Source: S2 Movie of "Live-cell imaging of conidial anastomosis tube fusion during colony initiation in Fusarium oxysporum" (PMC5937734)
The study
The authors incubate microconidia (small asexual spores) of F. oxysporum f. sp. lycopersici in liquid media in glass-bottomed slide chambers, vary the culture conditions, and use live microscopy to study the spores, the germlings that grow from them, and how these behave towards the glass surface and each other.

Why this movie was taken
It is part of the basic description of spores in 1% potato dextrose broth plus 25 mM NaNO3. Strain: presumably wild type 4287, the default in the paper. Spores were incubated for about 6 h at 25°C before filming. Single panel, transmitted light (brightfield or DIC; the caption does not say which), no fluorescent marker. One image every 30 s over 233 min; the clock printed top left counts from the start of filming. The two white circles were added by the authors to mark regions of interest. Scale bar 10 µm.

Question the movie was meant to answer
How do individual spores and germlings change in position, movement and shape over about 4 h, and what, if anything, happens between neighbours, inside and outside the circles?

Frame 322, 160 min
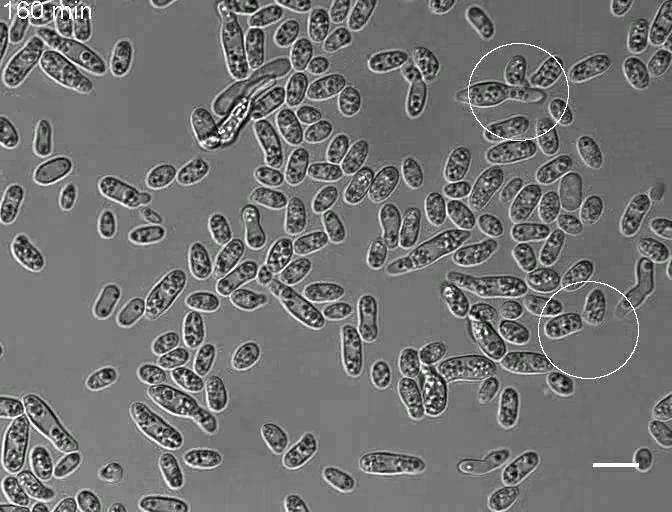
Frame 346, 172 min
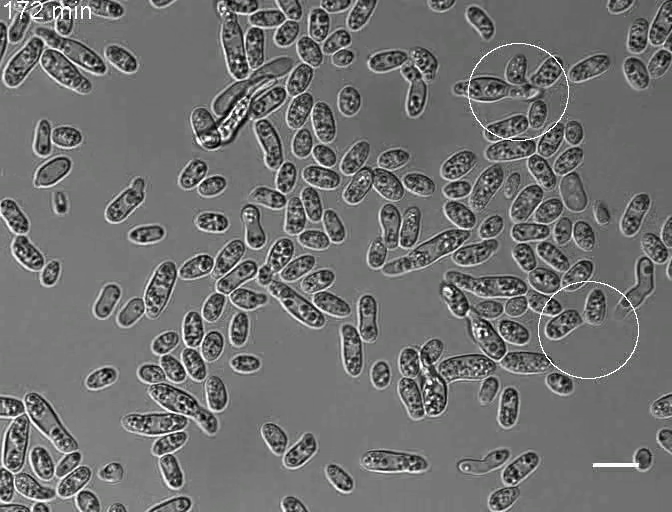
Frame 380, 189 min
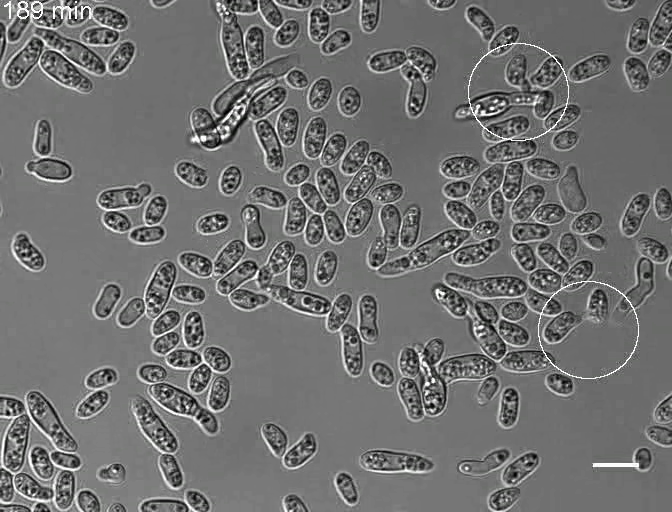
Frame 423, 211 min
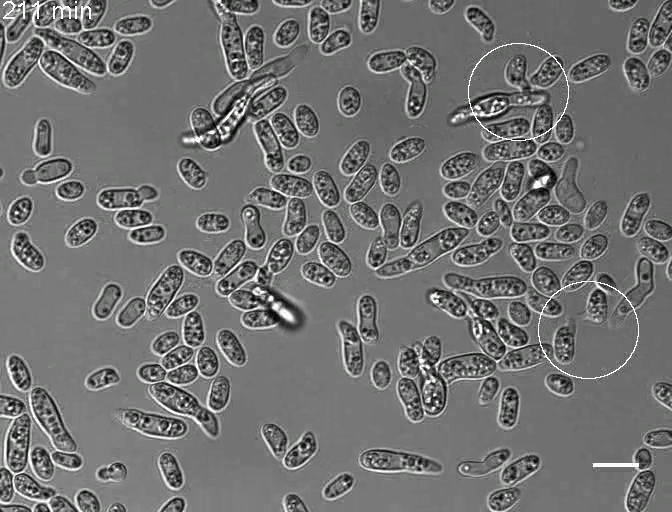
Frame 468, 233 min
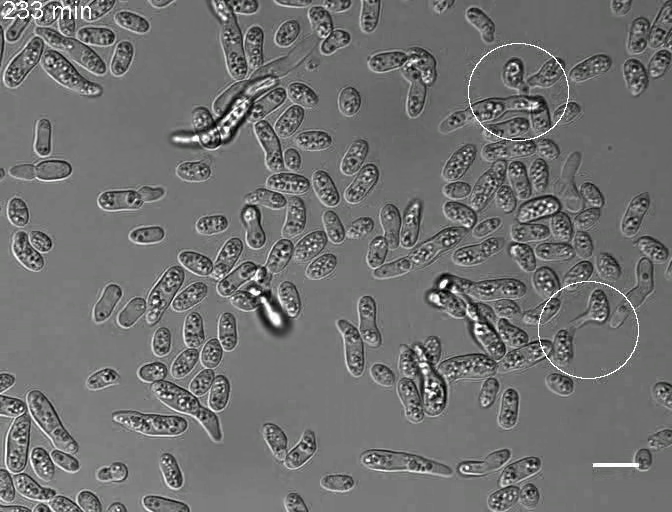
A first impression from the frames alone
The conidium swings one way in the plane, then reverses and rises, like release of a loaded lever. From about 180 to 193 min the body turns toward horizontal (roughly 35 to 12 degrees below horizontal in the view, estimated by eye). By 200 min its far end is strongly refractile and its direction has reversed. It then turns steadily the other way to about 60 degrees by 233 min while its projection shortens. Thermal rocking should fluctuate, but the sampled sequence is progressive in each phase. Growth at a hinged tip could strain the body against the glass until adhesion fails, after which turgor-driven wall expansion would lift it. The mechanics are inference.

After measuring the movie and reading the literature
Growing spores swing, lift, then swing back
In one movie of a soil fungus, two of the three lifting germlings examined closely swung slowly one way while lying flat, then tipped up and swung part or all of the way back; drifting neighbours touched one of them throughout, so release of stored strain is possible but untested.

Causes are untested here: height, force and adhesion were not measured, growth was not blocked, and the unattached control movie was opened but not viewed. What follows is what was seen.

A long conidium in the central group, touching its neighbours at one narrow end, lies flat and holds its direction to about frame 345. It then turns about 33 degrees in about 23 min, nearly to horizontal at frame 391. The turn is progressive, unlike the alternating direction of a hinged pair elsewhere (by eye).

The body brightens from frame 387, before it reverses at 391-392. Static neighbours keep their contrast, so the cell tilted and the focus did not move. The return is not steady: a step at lift-off, more at 399-404, a plateau near 35 degrees, a jump to 65 at 423-429, an overshoot to 71-75 and a settled angle near 63. Drifting spores touch the body through most of this. One lies along its upper flank at about frames 384-403 and could have pushed it the way it reversed; others pass beneath. The reader's own refuting condition, a collision at lift-off, is therefore partly met for this cell.

A second cell weakens the collision account. The germling in the upper circle turns about 32 degrees over some 30 min, then brightens and turns back about 14 degrees within 7 min. Nothing touches its free end when this starts, though a neighbour's projection sits on its pivot. A third germling rises without a clear reversal. So the order was seen in 2 of 3 lifting germlings inspected, in one field. It was seen in none of the other movies opened; in S7 a germling swings out and back, but its focus changes in the opposite order.

The best-supported account is that a tube growing among neighbours pivots the body and its far end tips up (inference). Whether the end is freed by adhesion failure with recoil, or tilted rigidly by a curving tube, cannot be told. A return lasting minutes does not show a stored elastic strain.

The source paper states that all germlings had adhered in S2, and that CAT growth pushed touching germlings apart in three cases. Two of its figures show raised germlings without discussing them. Growth that loads and breaks adhesion is known in bacteria; the nearest paper opened is PMC5856753, with PMC8599862. I found no report of this sequence in fungal germlings, in a limited search. It is a modest new case of a known kind.

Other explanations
1. Drifting spores push the tethered body (about 25% as main cause in the central case). For: far-end contact f376-387, a spore along the upper flank about f384-403 that could push in the direction of the reversal, spores beneath f392-404 and to f428, and a settled angle after they leave. Against: brightening began at f387 with the body only edged by spores; the top-circle germling begins to lift with nothing at its free end.

2. The tube tip curves upward or burrows under the hub and tilts the body rigidly (about 35%, counted inside the favoured growth explanation). For: the narrow end shifts under the hub and turns refractile. Cannot be separated from adhesion failure without z-stacks.

3. A neighbour's CAT presses on the pivot (about 10%). For: in the top-circle case a projection from the upper conidium sits on the tube. Untested.

4. Brownian rocking of a hinged cell (about 5%). A hinged pair alternates in direction between sampled frames (seen by eye, not tracked). The central body does not do this in the flat phase; free motion after lift may contribute.

5. Focus or camera artefact (under 2%): excluded by drift and neighbour contrast.

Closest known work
PMC5937734 (opened): same movie and organism; germlings pushed apart by CAT growth. Left as new: the tilt and the return swing with measured angles.

PMC5856753 (opened), nearest in mechanism: polar adhesion plus elongation loads bacteria, adhesion force drops after abrupt pole displacement, and tension at adhesion foci is linked to second-layer formation. Differs in organism and in having force measured. Left as new: only a fungal example of similar motion, without force.

PMC8599862 (opened): V. cholerae cells rotate away from the substrate when growth pressure overcomes adhesion; crowded biofilm, no in-plane reversal in passages read.

PMC4912089 (opened): Magnaporthe germlings lacking chitosan detach easily on washing; no growth-driven lifting in passages read.

PMC5766585 and PMC8780837 (openings of abstracts only): Fusarium germination analysis and Ca2+ in F. oxysporum CAT fusion; no such motion in the part shown.

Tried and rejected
Bright-pixel principal axis for azimuth: unreliable before f400 because neighbours enter the window. Intensity template after f383: fails as contrast inverts, replaced by an edge template. S7 tracker: lost the cell. An earlier wording of mine, that a push could not account for the reversal because the body turned toward the lower spore, is withdrawn: the upper-flank spore could push that way. Third lifting germling (from f224): rises as its tube grows, no clear reversal. The hub conidium was upright at f1 and lying by f60-90, so tilting goes in both directions.

